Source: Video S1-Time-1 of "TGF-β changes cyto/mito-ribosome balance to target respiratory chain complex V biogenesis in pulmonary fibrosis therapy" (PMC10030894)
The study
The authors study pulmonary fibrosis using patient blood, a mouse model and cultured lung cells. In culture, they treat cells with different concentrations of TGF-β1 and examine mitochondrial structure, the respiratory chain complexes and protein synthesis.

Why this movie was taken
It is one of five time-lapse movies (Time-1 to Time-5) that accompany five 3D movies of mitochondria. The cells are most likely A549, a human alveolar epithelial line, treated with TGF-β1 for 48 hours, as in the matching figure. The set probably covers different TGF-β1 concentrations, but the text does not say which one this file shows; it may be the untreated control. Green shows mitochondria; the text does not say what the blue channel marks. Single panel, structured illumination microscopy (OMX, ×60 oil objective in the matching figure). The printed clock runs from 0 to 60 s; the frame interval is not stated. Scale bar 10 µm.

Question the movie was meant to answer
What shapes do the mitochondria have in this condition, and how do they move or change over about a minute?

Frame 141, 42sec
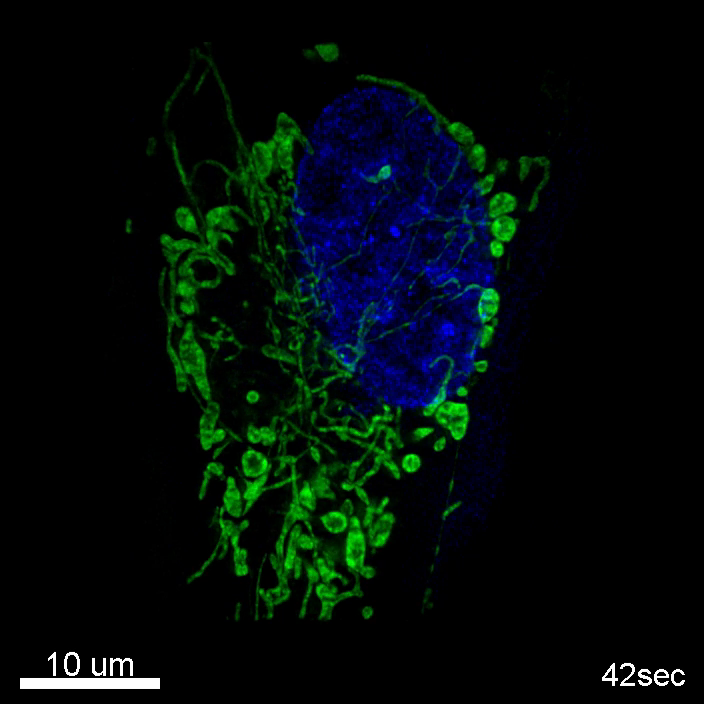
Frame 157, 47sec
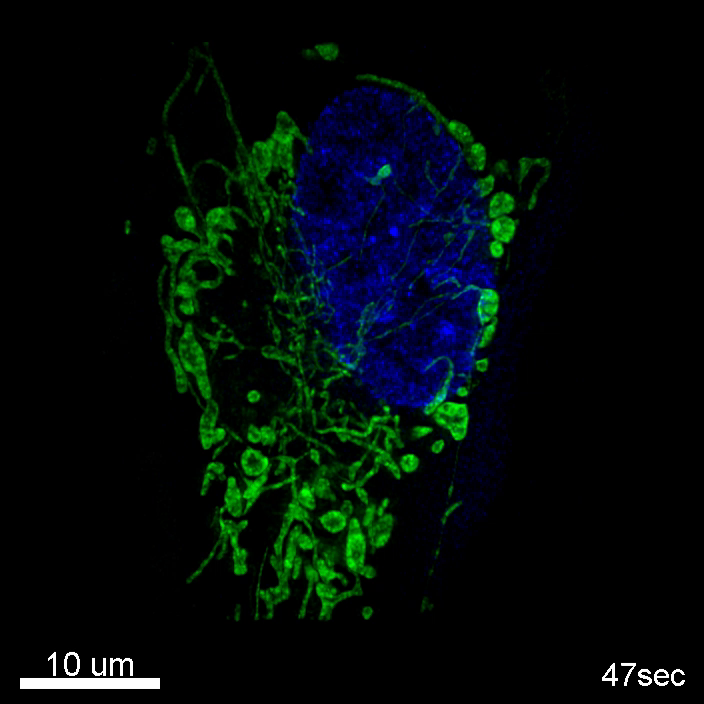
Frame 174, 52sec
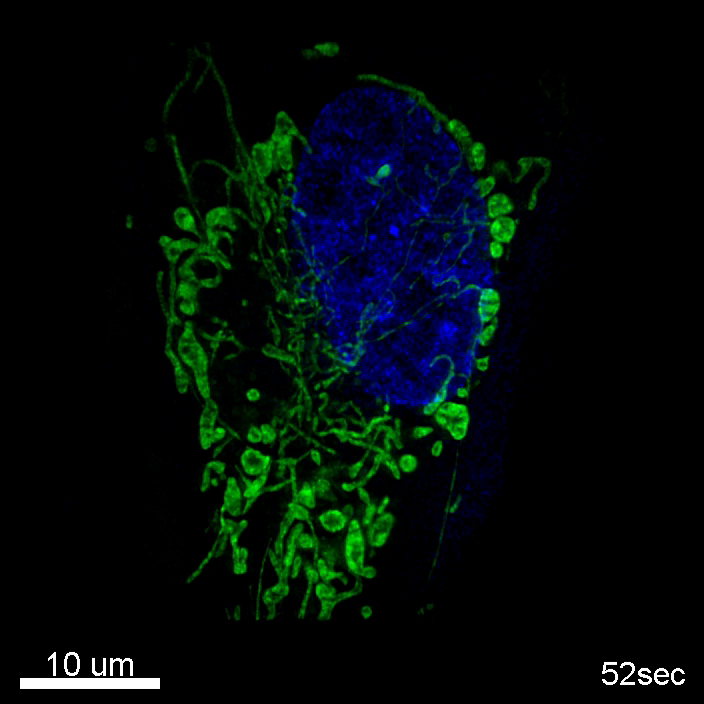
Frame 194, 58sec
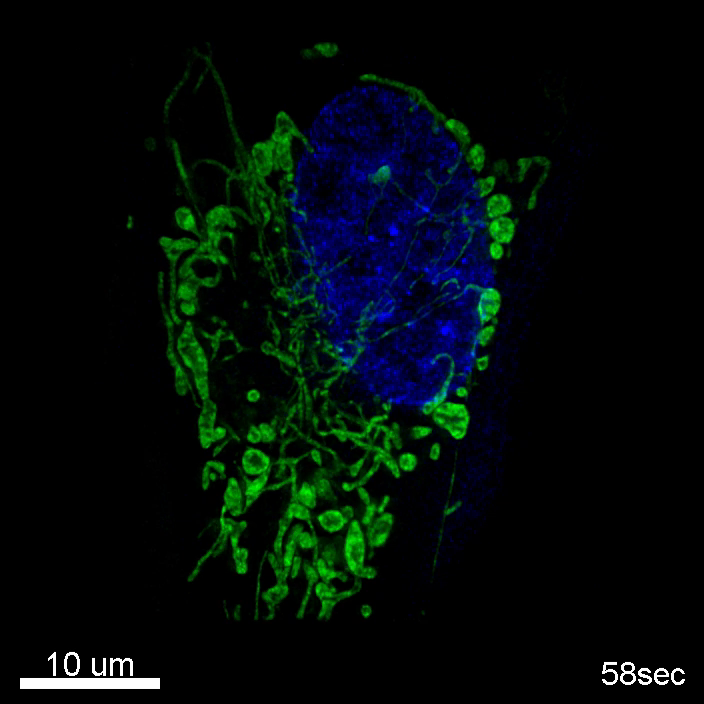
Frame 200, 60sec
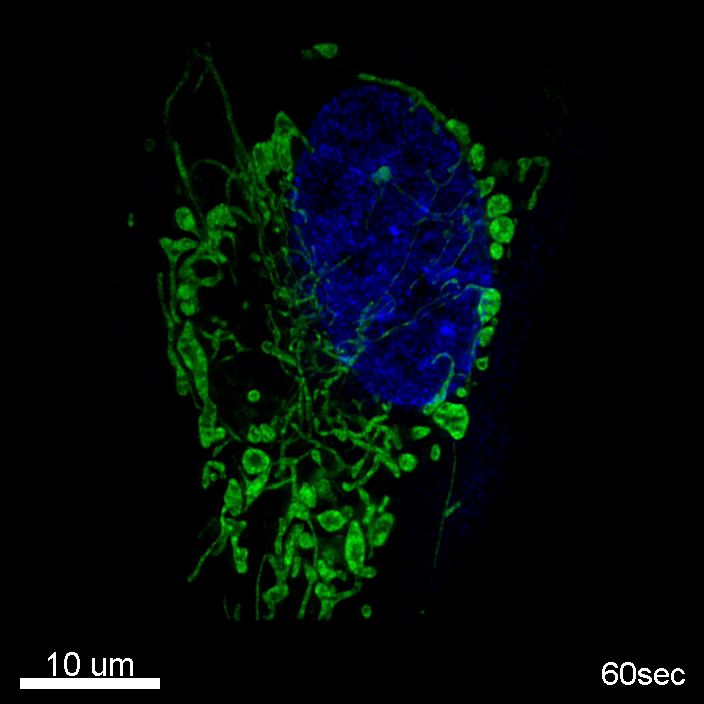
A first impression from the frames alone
The thread, its swellings and the rod recoil in one step when the link to the stalled mitochondrion is lost. Seen in frames: near 48 s a gap of more than 1 µm opens, the swellings smooth out, the remaining thickenings lie up to 1 µm nearer the nucleus, and the rod shortens from about 2 to 1 µm. Inference: simultaneous recoil of two structures is hard to explain by separate motors letting go. It suggests that both were mechanically coupled to one loaded track or to each other. Beading that disappears with the load points to tension as the cause of the beads. The step lies within one image interval of about 2 s, and a focus shift could mimic part of it.

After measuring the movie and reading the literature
A beaded mitochondrial thread suddenly becomes smooth again
In one cell, one very thin mitochondrial thread broke up into a string of beads for about ten seconds and then became smooth again between two images about two seconds apart; why it did so was not tested, and a neighbouring rod that seemed to shrink with it probably did not.

This rests on one event, on one thread, in one of five time-lapse movies. Tension, microtubules, calcium and membrane continuity were not measured, so the cause is untested.

A mitochondrial thread about 10 µm long runs along the lower right flank of the cell, past a short bright rod, towards a faint mitochondrion near the edge. Until about 35 s it is fairly even. Its faint end advances from about 9.1 to 10.2-10.4 µm (frames 112 to 132) while the thread gathers into beads with very dim stretches between. Three beads travel outward at about 0.13-0.15 µm/s for some 12 s.

Between frames 160 and 161 (~48 s) the beads vanish in one image. Unevenness along the thread falls from 0.92 and 1.11 (upper, lower) to 0.40 and 0.36, and the dim stretches brighten. Total signal changes by only 6%, or 13% with a tighter mask, so most of the marker spread back along the thread. Relative change is 0.91 in the thread and 0.17 elsewhere; other tiles shift by a quarter pixel at most.

Two parts of the original account do not hold. The rod probably did not shorten: the piece lost from its end looks like a thread bead that slid behind it, and measured off the thread the rod is 1.28 µm before and 1.19-1.27 µm after. A plain threshold does show shortening, but it merges rod and thread. Nor did the gap of more than 1 µm open in this step: the faint tail still reached about 11 µm just after, and the clear gap is one image later. The far mitochondrion had changed earlier. Inward shift is clear only for the upper segment (0.67 µm; lower 0.09 µm at first).

The best reading is reversible pearling of a tubule drawn outward. Several measurements speak against simple load and release: the tail stayed out when the beads vanished, the innermost bead moved most, thickenings drifted before beading, the upper segment lost signal during beading, and mild unevenness returned. A calcium, osmotic or light-stress pulse, or moving cargo, is not excluded.

No repeat was seen in 0 of 4 other time-lapses, judged from single crops lacking a comparable thread. The source letter uses the movies for swollen shapes. Drawn-out, retrieved tubules and reversible pearling, including by force, are known; the primary pearling paper was not readable. What remains is a single new example of a known kind.

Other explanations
1) Tension-independent reversible pearling (calcium, osmotic or light stress), about 0.2. For: known to be fast and reversible; does not need release at the tip, which fits the tail staying out. Against: beading began as the end advanced. Not tested.
2) Beads are separate cargo, nucleoids or small mitochondria moving on a track, about 0.15. For: outward motion at similar speeds, earlier drift of thickenings. Against: all vanish at once while inter-bead signal rises. Not excluded.
3) Focus, tilt, drift or compression, about 0.05. Against: tiles elsewhere are still and the new state persists. Local tilt of the thread was not tested in 3D; codec partial updates exist (frames 154-156, 167-168), but frame 161 is one complete change.
4) Thread and rod coupled to one loaded track (first reader), about 0.05. For: plain-threshold rod length falls. Against: off-thread rod length and area hold.

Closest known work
Nearest: PMC13627768 (opened, passages), review of mitochondrial pearling: fast, reversible, treated as a tension-driven instability; says calcium-independent mechanical force can induce it but the nature of such forces is unknown. Same: reversible beads on a continuous imaged thread. Left as new: one example in which beading accompanies natural advance of a thin thread.
PMC10998583 (opened, passages), tail-autotomy fission: pulling draws out thin tubules that break or are retrieved. Differs: no pearl, bead, recoil or snap passage on reversible beading was found.
PMC7478960 (opened, passages), KIF5B-driven dynamic tubulation: tubules extend and retract. Differs: no beading-to-smooth step in the passages found.
PMC11853634 (abstract only), light-induced pearl-necklace mitochondria in fibroblasts: possible phototoxic trigger.
Sturm et al. 2025 (PMC12586885), the primary mechanism paper, could not be opened; Landoni et al. 2026 known only through the review. Either may contain this case.

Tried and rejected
Global shift or focus jump: rejected by tile registration (first attempt failed on a software argument). Signal loss: mostly rejected by summed intensity. Plain-threshold rod length shows shortening but merges rod and thread; replaced by an off-thread measure and enlarged views. A 15-count tip threshold missed the faint tail; replaced by low-level profiles. Upper-left threads of the same cell show no similar step by eye. Not run, no calls left: 3D tilt of this thread in 3D-1, and an automatic search for the same step in the other movies.

